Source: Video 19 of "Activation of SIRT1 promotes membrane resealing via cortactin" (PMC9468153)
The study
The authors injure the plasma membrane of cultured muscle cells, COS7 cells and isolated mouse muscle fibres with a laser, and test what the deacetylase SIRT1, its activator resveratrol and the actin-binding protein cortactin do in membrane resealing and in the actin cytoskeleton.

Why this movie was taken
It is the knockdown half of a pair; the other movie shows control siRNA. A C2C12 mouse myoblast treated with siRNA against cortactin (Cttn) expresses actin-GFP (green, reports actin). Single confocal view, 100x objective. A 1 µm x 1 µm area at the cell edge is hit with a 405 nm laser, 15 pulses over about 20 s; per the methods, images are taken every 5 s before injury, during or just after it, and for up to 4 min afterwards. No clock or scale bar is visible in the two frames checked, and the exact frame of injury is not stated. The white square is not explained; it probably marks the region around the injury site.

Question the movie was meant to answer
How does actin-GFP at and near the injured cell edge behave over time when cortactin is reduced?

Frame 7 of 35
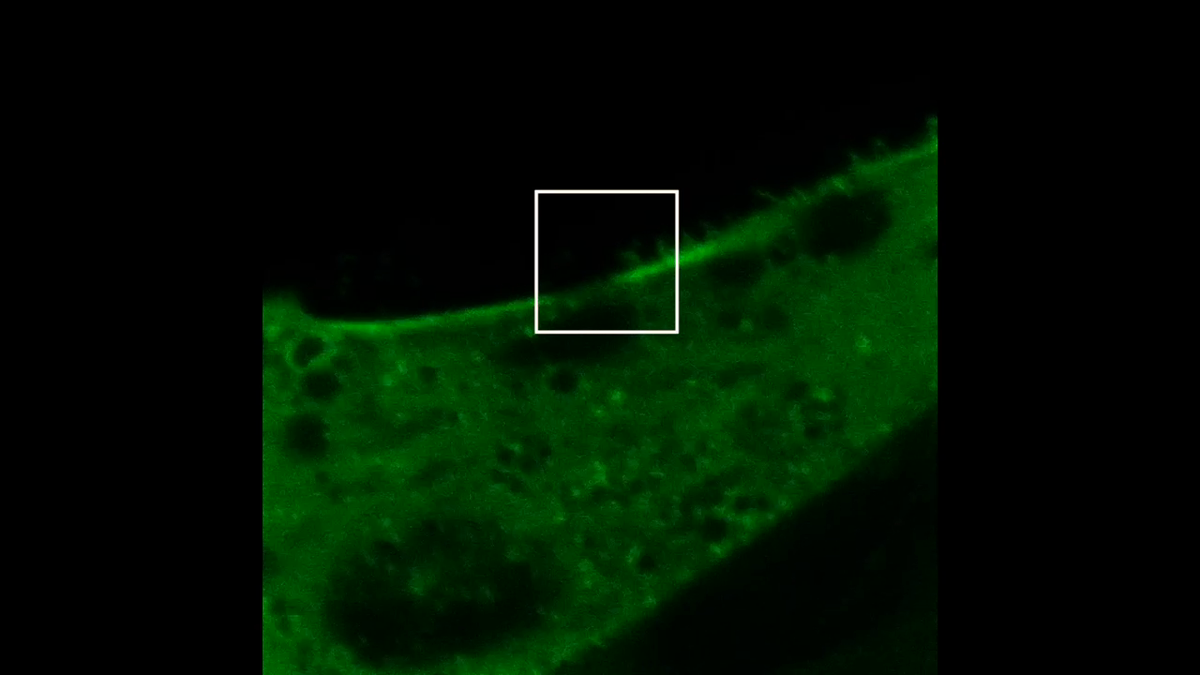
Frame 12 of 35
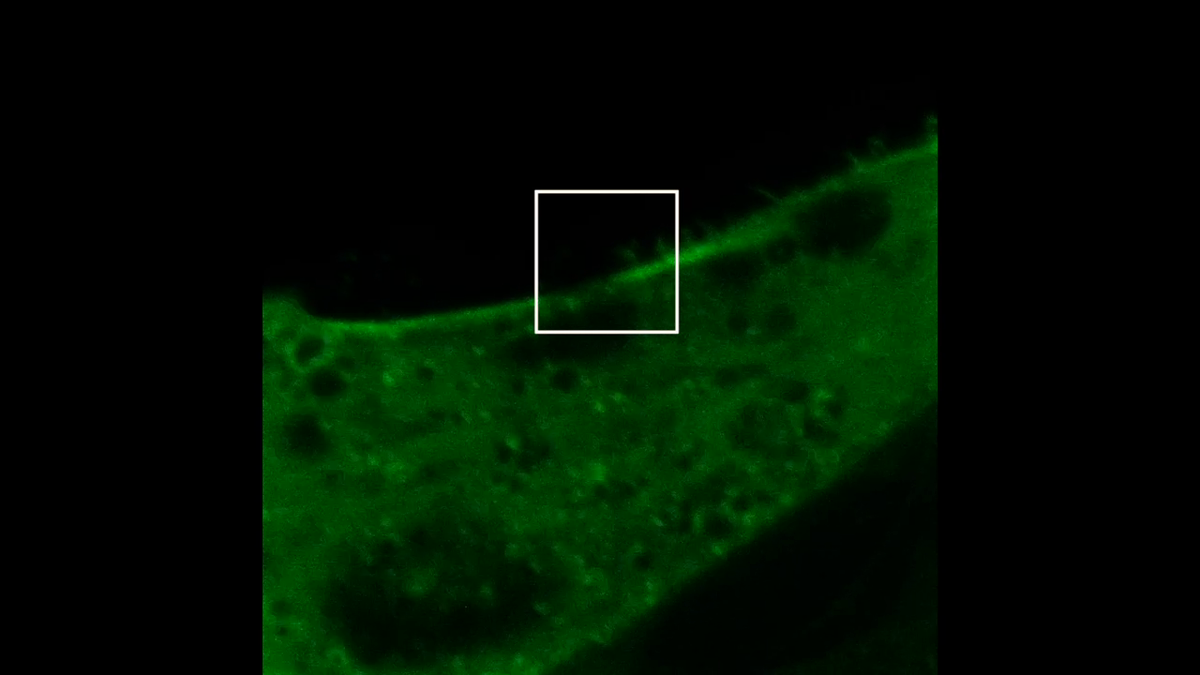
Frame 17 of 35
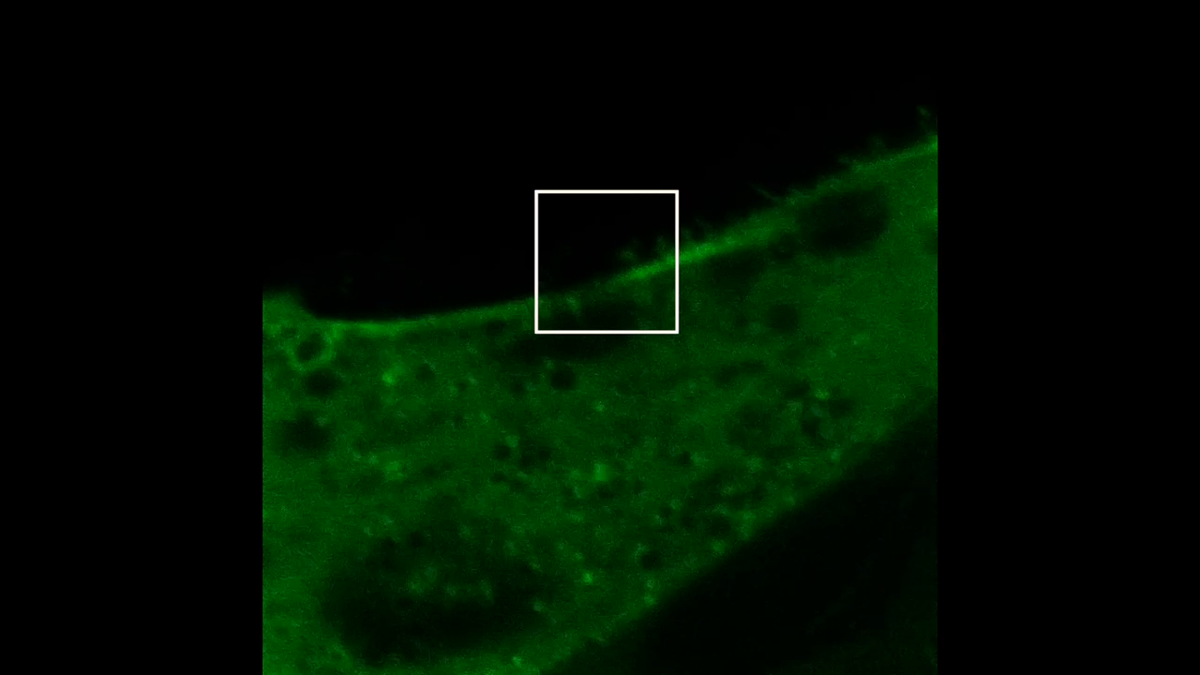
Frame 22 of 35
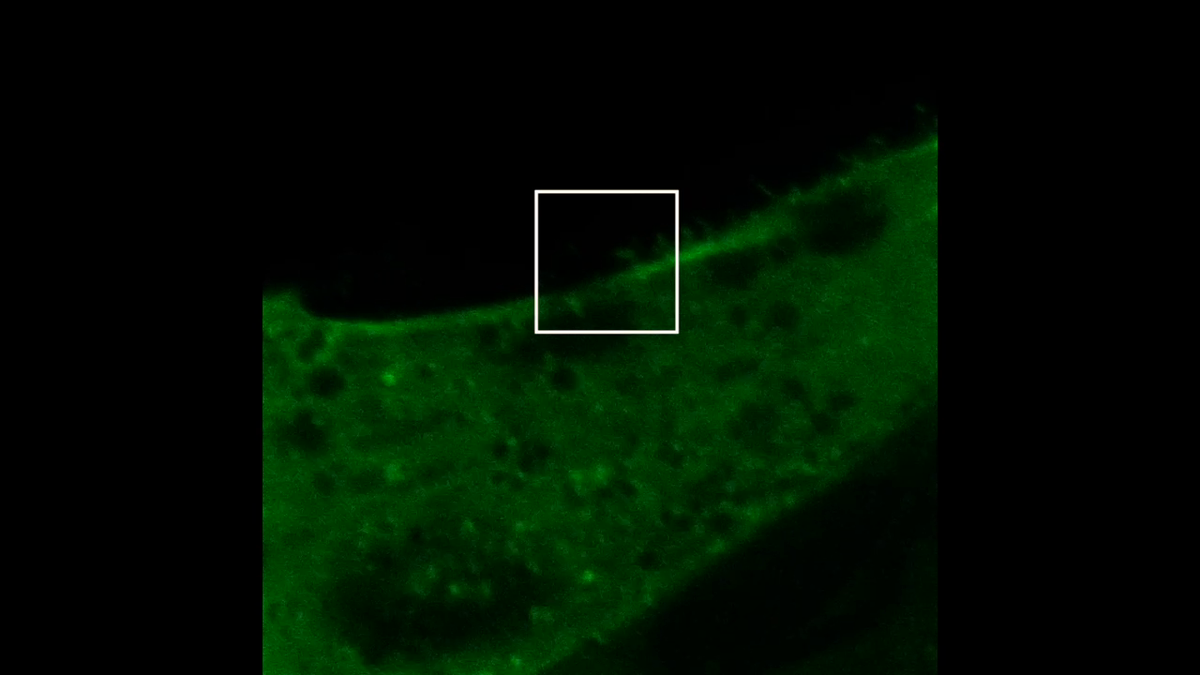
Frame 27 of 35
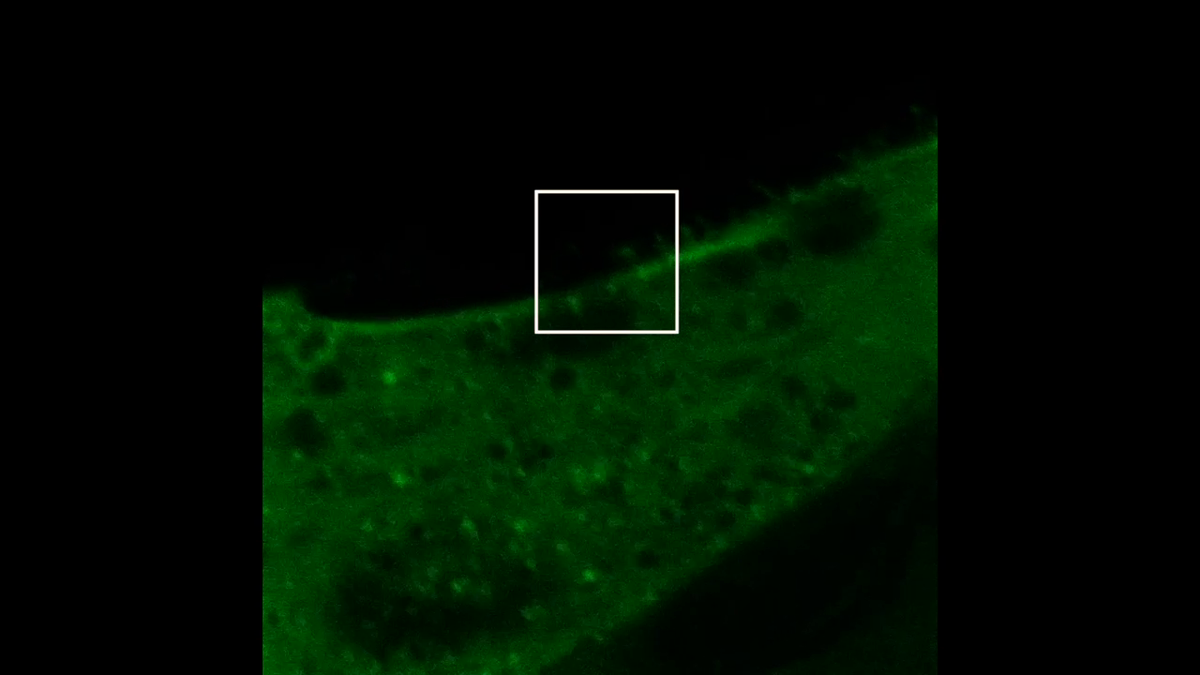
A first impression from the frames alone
Actin returns to the wound as separate compact spots that never spread. Seen: one speck emerges by about frame 7 near the spike-free stump, is clear by frame 12 and brightens again around frame 32 while the cell dims. A second flashes at frame 20 and is established by frame 27. They do not merge or spread along the edge. In the companion control, as recorded in the summary, a single patch forms near mid-gap. Inference: nucleation may start but branched networks fail to propagate when cortactin is low. Alternatively, these are actin-coated vesicles docked at the wound margin. The spots sit near the stumps rather than mid-gap, which might mean old filament ends seed them.

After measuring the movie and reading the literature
Actin spots appear at a cortactin-depleted wound edge
In the one filmed muscle cell with reduced cortactin, actin returned to a laser wound as two small fixed spots while the stretch between them did not refill, but the matched normal cell also made one compact spot, so the spots themselves cannot be put down to low cortactin.

What could not be tested comes first. There is one cortactin-knockdown movie, so nothing here shows that cortactin causes the pattern. The one available test of the reader's idea, looking for similar spots in controls, went against it.

A laser interrupted the actin cable at a myoblast's edge between frames 2 and 3. Actin then returned as two spots, as the reader said. Spot A, inside the gap, climbs from 0.81 to 1.32 times cytoplasm by frame 12 and 1.74 by frame 31, its raw brightness rising while the cell dims. Spot B flashes at frame 20, fades at 21 and lasts from about frame 23. They stay put, separate and narrow. A third bead is left as the right stump thins. Drift is negligible until frame 33, and other puncta do not brighten together, although single puncta vary as much as A.

The matched control also makes one compact, fixed patch of similar pixel width, so 1 of 5 other movies has the feature. Persistent foci also lie on uninjured edge and in the cytoplasm of the knockdown cell.

What differs is the space between. Corrected for dimming, the low-percentile gap signal ends at 0.98 of its starting value in the knockdown cell (0.96-1.14 across nine settings), and rises in 5 of 5 other cells: 1.90 in the matched control, 1.44 in S16, and much more in S9, S10 and S15, whose references are weaker. S15, which resembles the control panel of Fig 3d, redraws a thin line across the whole gap.

Some measurements oppose this reading. The mean gap signal, spots included, does rise in the knockdown cell, from 0.78 to 1.03 of cell mean. Measured against the fading cable, its gap also appears to recover. Its gap lies over a dark organelle and lost less actin at first than most; S16 lost less still yet refilled. The paper's six-cell knockdown average recovers partly.

The best reading is that ordinary foci, cortical or on vesicles, stand out because the band around them does not return. Cable remnants, vesicles and cell-to-cell variation stay open; nucleation without propagation is untested.

The paper reports attenuated accumulation and shows this cell only to 40 s; supplementary Figs S4, S5 and S7 add no cortactin-knockdown wound. Nearest opened work: uniform actin return in HeLa wounds, actin-containing knobs in injured cells, and Arp2/3-dependent wound actin in Dictyostelium. What is left as new is a one-cell description.

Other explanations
These overlap; figures are not meant to sum to 1.
1. Actin-coated vesicles or endosomes at the margin. For: about 300 puncta detections per frame in the cytoplasm; on-off-on of B at 20-22; the authors' own scheme, Fig S7, draws vesicles with F-actin at the wound. Against: A strengthens in place over frames 6-12 rather than arriving; most other puncta lose linkage within 3 frames (82-86%, strict linking), whereas A lasts. About 0.3; one channel cannot separate it.
2. Remnants of old cable. For: B and the third bead appear where the right stump thins. Against: A is about 18 px inside the left gap boundary and rises from little. About 0.3 for B and the third bead, 0.1 for A.
3. Nucleation without propagation because cortactin is low (the reader's). For: background flat. Against: the control patch does not spread either; nothing measures nucleation or turnover. About 0.12.
4. Start of a small membrane protrusion: the paper's Fig S5 shows an injured cell whose accumulated actin forms a small protrusion by 280 s. Against: A and B stay on the cytoplasmic side and no protrusion is seen at them. About 0.05.
5. Cell-to-cell variation (organelle, shallow loss) as the source of the spotty-versus-continuous contrast. About 0.35.
6. Noise, focus, drift or compression. Against: consecutive frames, registration, no matching step in other puncta. About 0.03 for existence; focus may shape frames 33-35.

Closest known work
Nearest opened: PMC9468153 (source; opened): same cell; reports less actin overall with knockdown. Left as new: only the description that in this cell the return is in fixed spots over a flat background.
PMC6636100 (passages opened): laser-wounded HeLa, F-actin returns uniformly over 37 wounds; differs in cell, large basal wound, reporter, no cortactin manipulation.
PMC9564287 (passages opened): Dictyostelium wounds; actin assembles de novo, and Arp2/3 or WASP loss lowers and delays it; same idea that branched nucleation feeds wound actin, but gives amplitude and timing, and the passages read give no spots and no cortactin.
PMC11387490 (passages opened): injured cells form submembranous septin/F-actin/annexin A2 knobs and loops; compact actin domains after injury are therefore known; differs in pore toxin and mechanical injury, minutes, no cortactin knockdown.
PMC11102864, PMC10613254 (abstracts only): cortactin stabilises Arp2/3 branches.

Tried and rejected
First kymograph traced the white box; discarded, redone. Spots mark the knockdown: rejected, S18 has one. Spots are unique to the wound: rejected (some sites there are spikes). Cell-wide rise in puncta: rejected, counts 94-105 after frame 6, 8-13 over the nucleus. Global focus step behind the frame-31 brightening: not supported. Ratio to flanking cable (0.39 to 0.91) would say the knockdown gap recovers; it is driven by fading of the flank itself (raw 0.32 to 0.27) and is reported as contrary. A local cytoplasm patch fell to zero in S9, so whole-cell references replaced it. Not claimed: absolute sizes (no scale bar in the movie) or seconds (frame interval not verified).

